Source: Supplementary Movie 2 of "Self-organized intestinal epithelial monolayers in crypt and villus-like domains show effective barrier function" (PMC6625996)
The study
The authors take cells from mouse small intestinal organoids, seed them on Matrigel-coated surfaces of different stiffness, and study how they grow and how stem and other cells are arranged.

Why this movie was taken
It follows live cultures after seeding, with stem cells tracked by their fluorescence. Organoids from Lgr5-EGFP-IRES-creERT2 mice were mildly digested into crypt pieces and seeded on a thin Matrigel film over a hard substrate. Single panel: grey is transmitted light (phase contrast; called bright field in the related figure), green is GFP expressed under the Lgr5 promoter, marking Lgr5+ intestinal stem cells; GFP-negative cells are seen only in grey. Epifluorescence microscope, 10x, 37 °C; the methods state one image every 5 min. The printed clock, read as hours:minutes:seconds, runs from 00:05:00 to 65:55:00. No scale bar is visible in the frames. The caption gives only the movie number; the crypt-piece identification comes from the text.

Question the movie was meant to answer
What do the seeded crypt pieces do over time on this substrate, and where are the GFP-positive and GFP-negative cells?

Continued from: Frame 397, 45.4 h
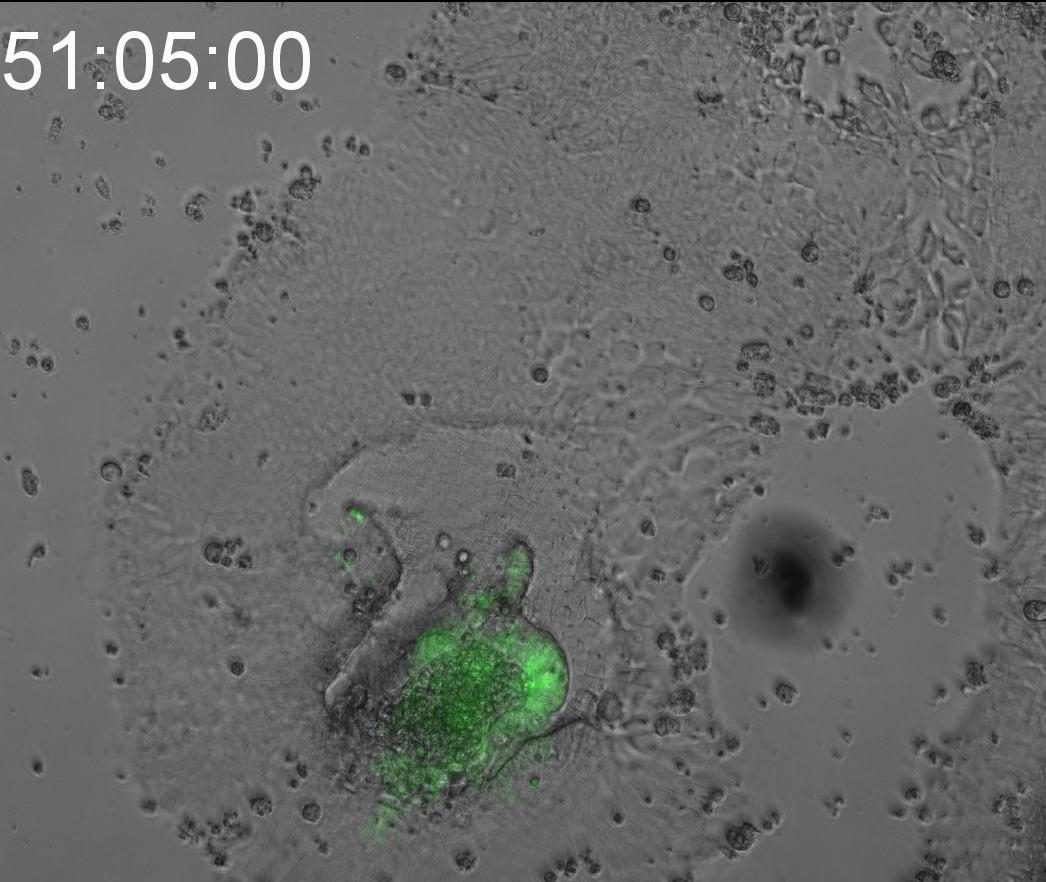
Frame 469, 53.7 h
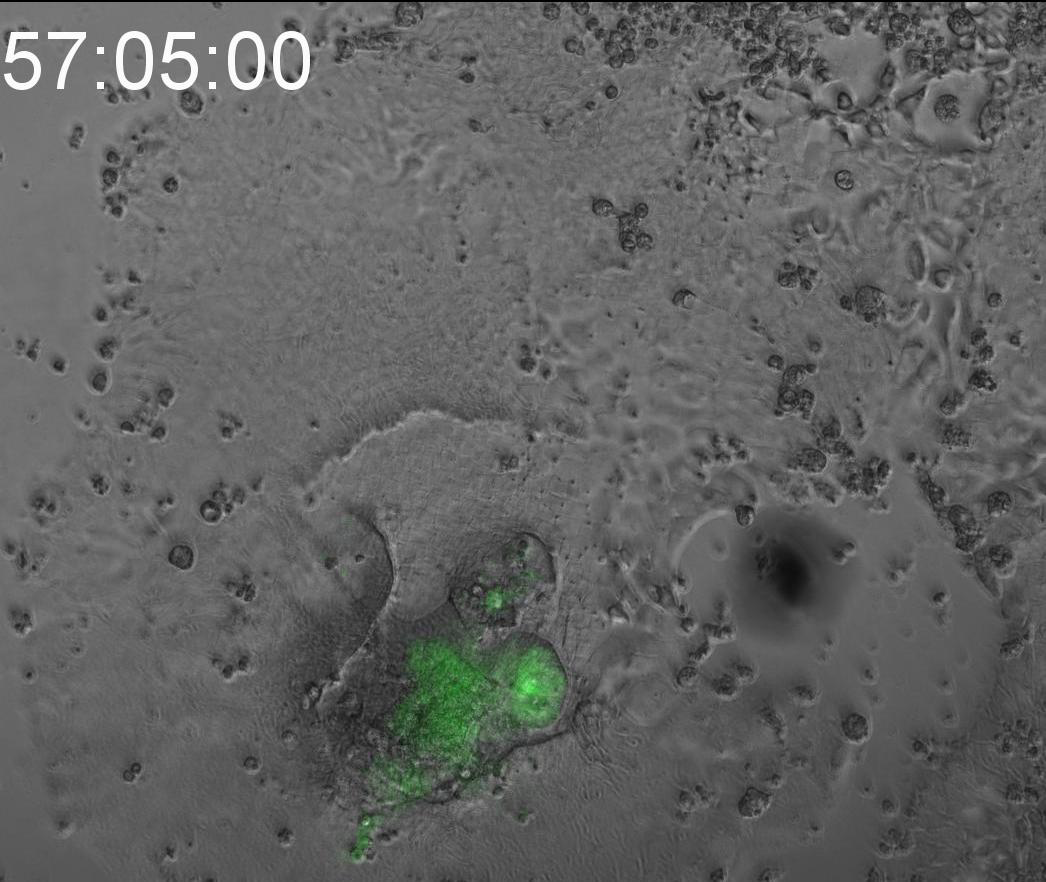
The larger stem-rich bud is rounding up into a crypt-like sphere, while the smaller one beside it swells and loses most of its Lgr5-GFP. Over six hours the large bud narrows where it joins the core, and its GFP shifts from a thick outer wall to a bright centre with fainter radial stripes. Columnar cells converging on a narrow lumen, seen end-on, would look like this; apical constriction could drive it, though dense material in the lumen is another explanation.

The small finger widens within the first hour, then slowly becomes a sac holding rounded cells and a few GFP-positive spots. It is probably inflating and collecting shed cells as its wall differentiates. All GFP first brightens together until about 51:40, along with a background haze, then fades: the large bud and the core lose about half of that peak by 57:05, but the small sac more than four-fifths. The shared rise and fall is probably optical, with bleaching, and only the sac's extra loss suggests a local change. The separate GFP-positive group also nearly disappears, but it was so weak that the haze may account for much of it.

GFP-negative sheets keep advancing outward and into the bare gap, mostly from its lower side, and regular cobblestone outlines near the buds suggest mature junctions. A thin file of GFP-positive cells persists at the core's far end.

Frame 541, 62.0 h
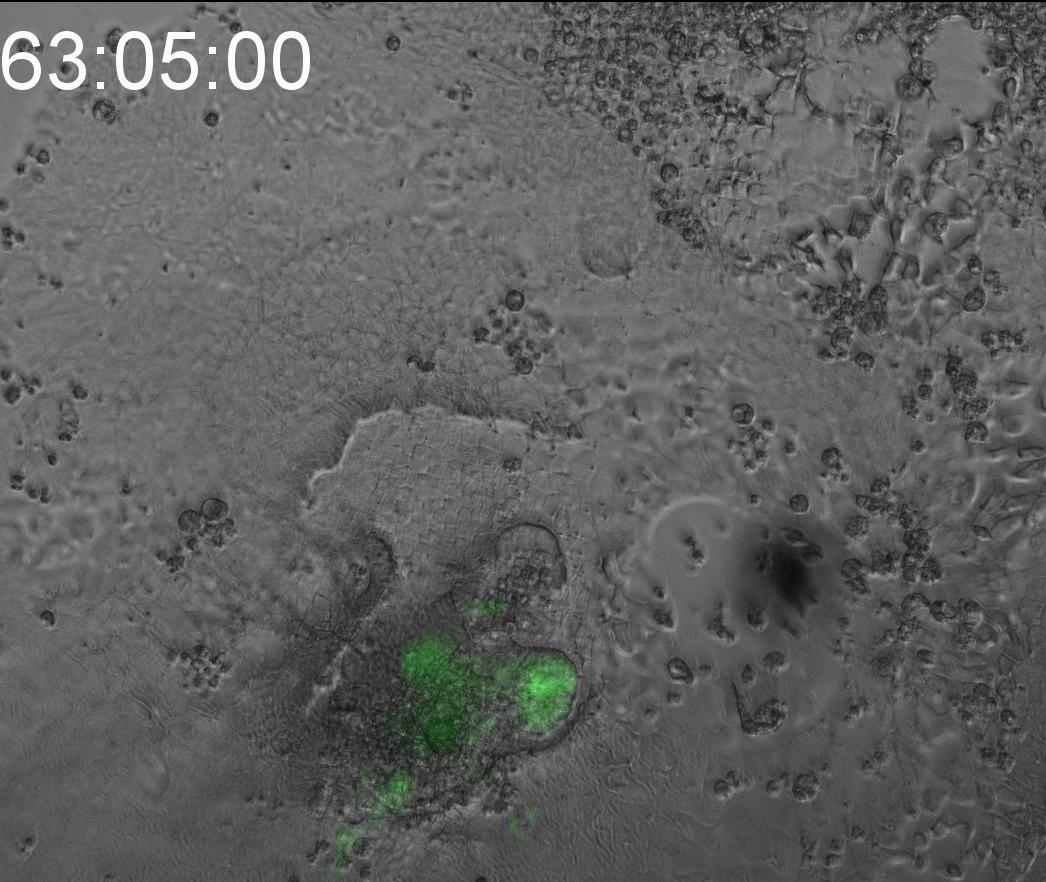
The stem-rich bud holds its crypt-like form while GFP-negative epithelium closes much of the bare gap and is probably being pulled open elsewhere. Between 57:05 and 63:05 on the clock, Lgr5-GFP in the bud changes from a bright centre to a striped ring, then fills its outer part, as turning or rearranging columnar cells might produce; a focus change could add to this. GFP dims and becomes patchier in the core, and the swollen sac loses most of its spots, consistent with thinning, differentiation or continued bleaching. A few GFP-positive cells lie just outside the core, perhaps shed or migrating with retained EGFP.

The gap now shrinks mainly as the far sheet advances. The upper sheet already has smooth openings crossed by stretched cells farther out. Nearer the core, more of its cells stretch into struts, and a new smooth-edged opening, small by 61:20, is clear by 62:05 beside a growing heap of rounded cells. By 63:05 angular cells span it. Tension exceeding junction strength, or loss of shed cells, would explain this. A smooth oval also emerges nearby, possibly a fluid-lifted blister.

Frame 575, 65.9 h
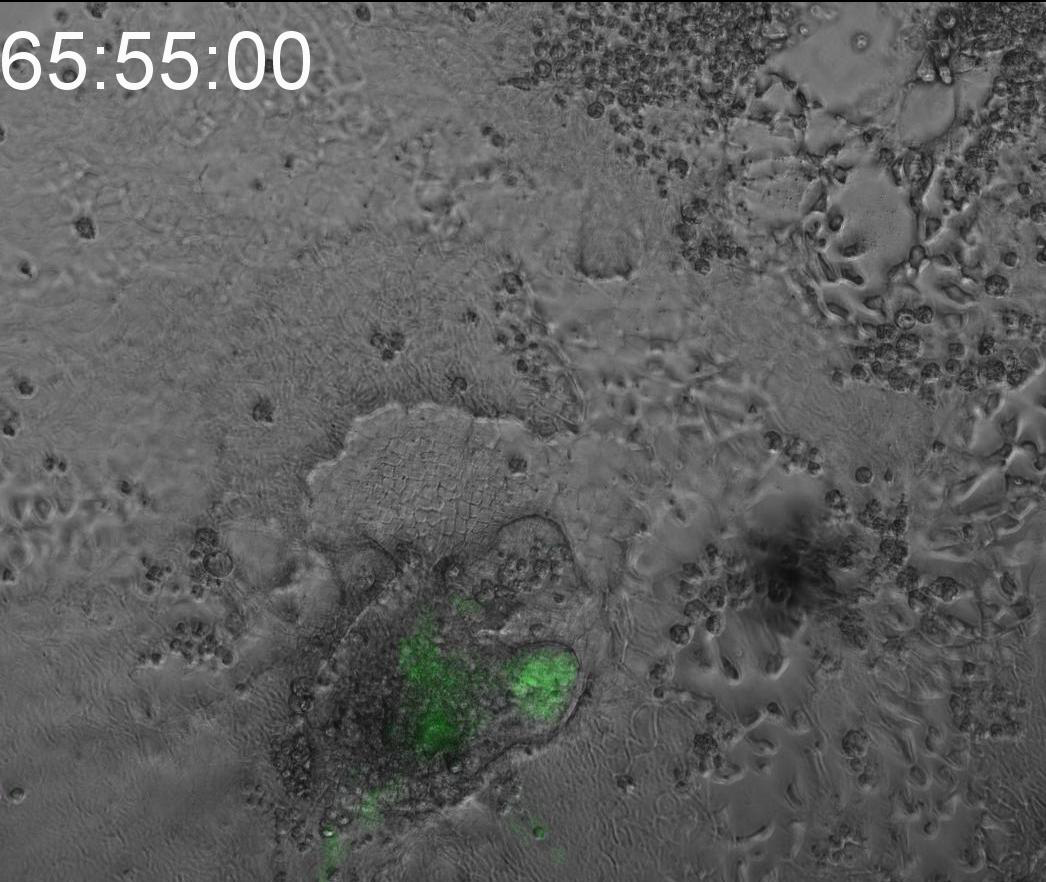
The stem-rich bud persists while the GFP-negative epithelium keeps spreading and, in places, pulls apart. In the upper sheet, the angular cells that spanned the opening draw back to its rim between 63:05 and 64:00 on the clock, and a second opening beyond it also enlarges. This strengthens the case for tension exceeding junction or matrix attachment, although very thin cells might still cover these smooth areas. Rounded cells accumulate beside the main opening, probably through shedding. Focus alternates between frames, so the opening's fainter outlines at 64:30 and 65:25 are not healing.

The bare gap nearer the bud loses its smooth border by 65:55, probably as cells crawl across it, but stretched cells and new spaces appear beside it.

Lgr5-GFP stays concentrated in the bud, whereas the core's signal becomes dimmer and narrower, and its far-end file fades. Cell loss, differentiation or bleaching could contribute. A sharper border develops along the core's side, and the nearby cobblestone sheet remains GFP-negative. The recording therefore ends with a crypt-like stem domain beside spread, probably differentiated epithelium.

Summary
Lgr5+ stem cells sustain intestinal epithelium, while their differentiating progeny leave the niche and are shed. On this thin Matrigel film, adhesion favoured spreading, while probable actomyosin tension and cell–cell adhesion favoured compaction. The partly spread GFP-rich piece and neighbouring GFP-negative sheet first drew together into a thick mass (0:05 to 5:15 on the clock), and the linked patch joined at about 6 to 7.5 h. A GFP rim around a granular centre, probably a lumen, appeared by 15:00. After an unrecorded interval, a GFP-rich core sat within a thin GFP-negative skirt (23:00). The skirt expanded and met a neighbouring sheet at about 37:35, while the core gathered rounded cells and its GFP faded by similar shares in most regions, as bleaching would do. After a second unrecorded interval, a bright GFP-rich bud projected from the core (51:00) and persisted to 65:55, while surrounding GFP-negative epithelium spread and partly pulled apart.

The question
The pieces condense, then form dense stem-rich domains surrounded by expanding, flat epithelium. GFP-positive cells stay mainly in the core and, later, its bud; GFP-negative cells form the surrounding sheet, part of the core and probably most shed cells. The 23:25, 39:55 and 65:55 frames show this best; 0:05 and 5:15 show the earlier compaction.

The movie answers the location question clearly for this field, but the whole question only partly. Fixed debris shows that the same piece is followed throughout, yet the recording gaps (15:00–23:00, 40:00–51:00) hide the skirt's origin and the bud's emergence. GFP-negative identity, lumens and division are not established, and neighbouring sheets contribute. Lingering EGFP, probable bleaching and a shared brightening early in each recording mean that GFP shows where stem-rich cells are better than how much Lgr5 they express.

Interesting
Between about 33:50 and 34:05, a smooth border and GFP crescent abruptly enclose the core's packed cells, then fade over about an hour from 35:45. The outer edge does not move, so inflation and rupture are not shown; wall cells drawing back from a cavity, upward filling or a local height change could each explain it. The switch is clear, its cause is not; confocal stacks with membrane dye, ZO-1 staining and CFTR inhibition would test it.

A bright GFP-rich bud is present at 51:00, although core GFP had faded by 39:55. The fade may have been largely bleaching, with EGFP replaced while imaging stopped, or new settings may exaggerate the recovery; alternatively, a few surviving stem cells may have rebuilt a niche or progeny regained Lgr5 expression. The bud is clear, its origin unknown; an unilluminated control, continuous lineage tracing, EdU and Paneth-cell staining would separate these.

Smooth-edged openings in the outlying GFP-negative sheet are present by 51:00; another opens nearer the core between about 61:20 and 62:05 beside heaped rounded cells and is larger at 65:55. Tension may exceed junction or matrix strength, perhaps helped by cell loss. Opening is fairly certain, the cause is not; laser cuts, myosin inhibition, caspase reporters and softer substrates would test it.

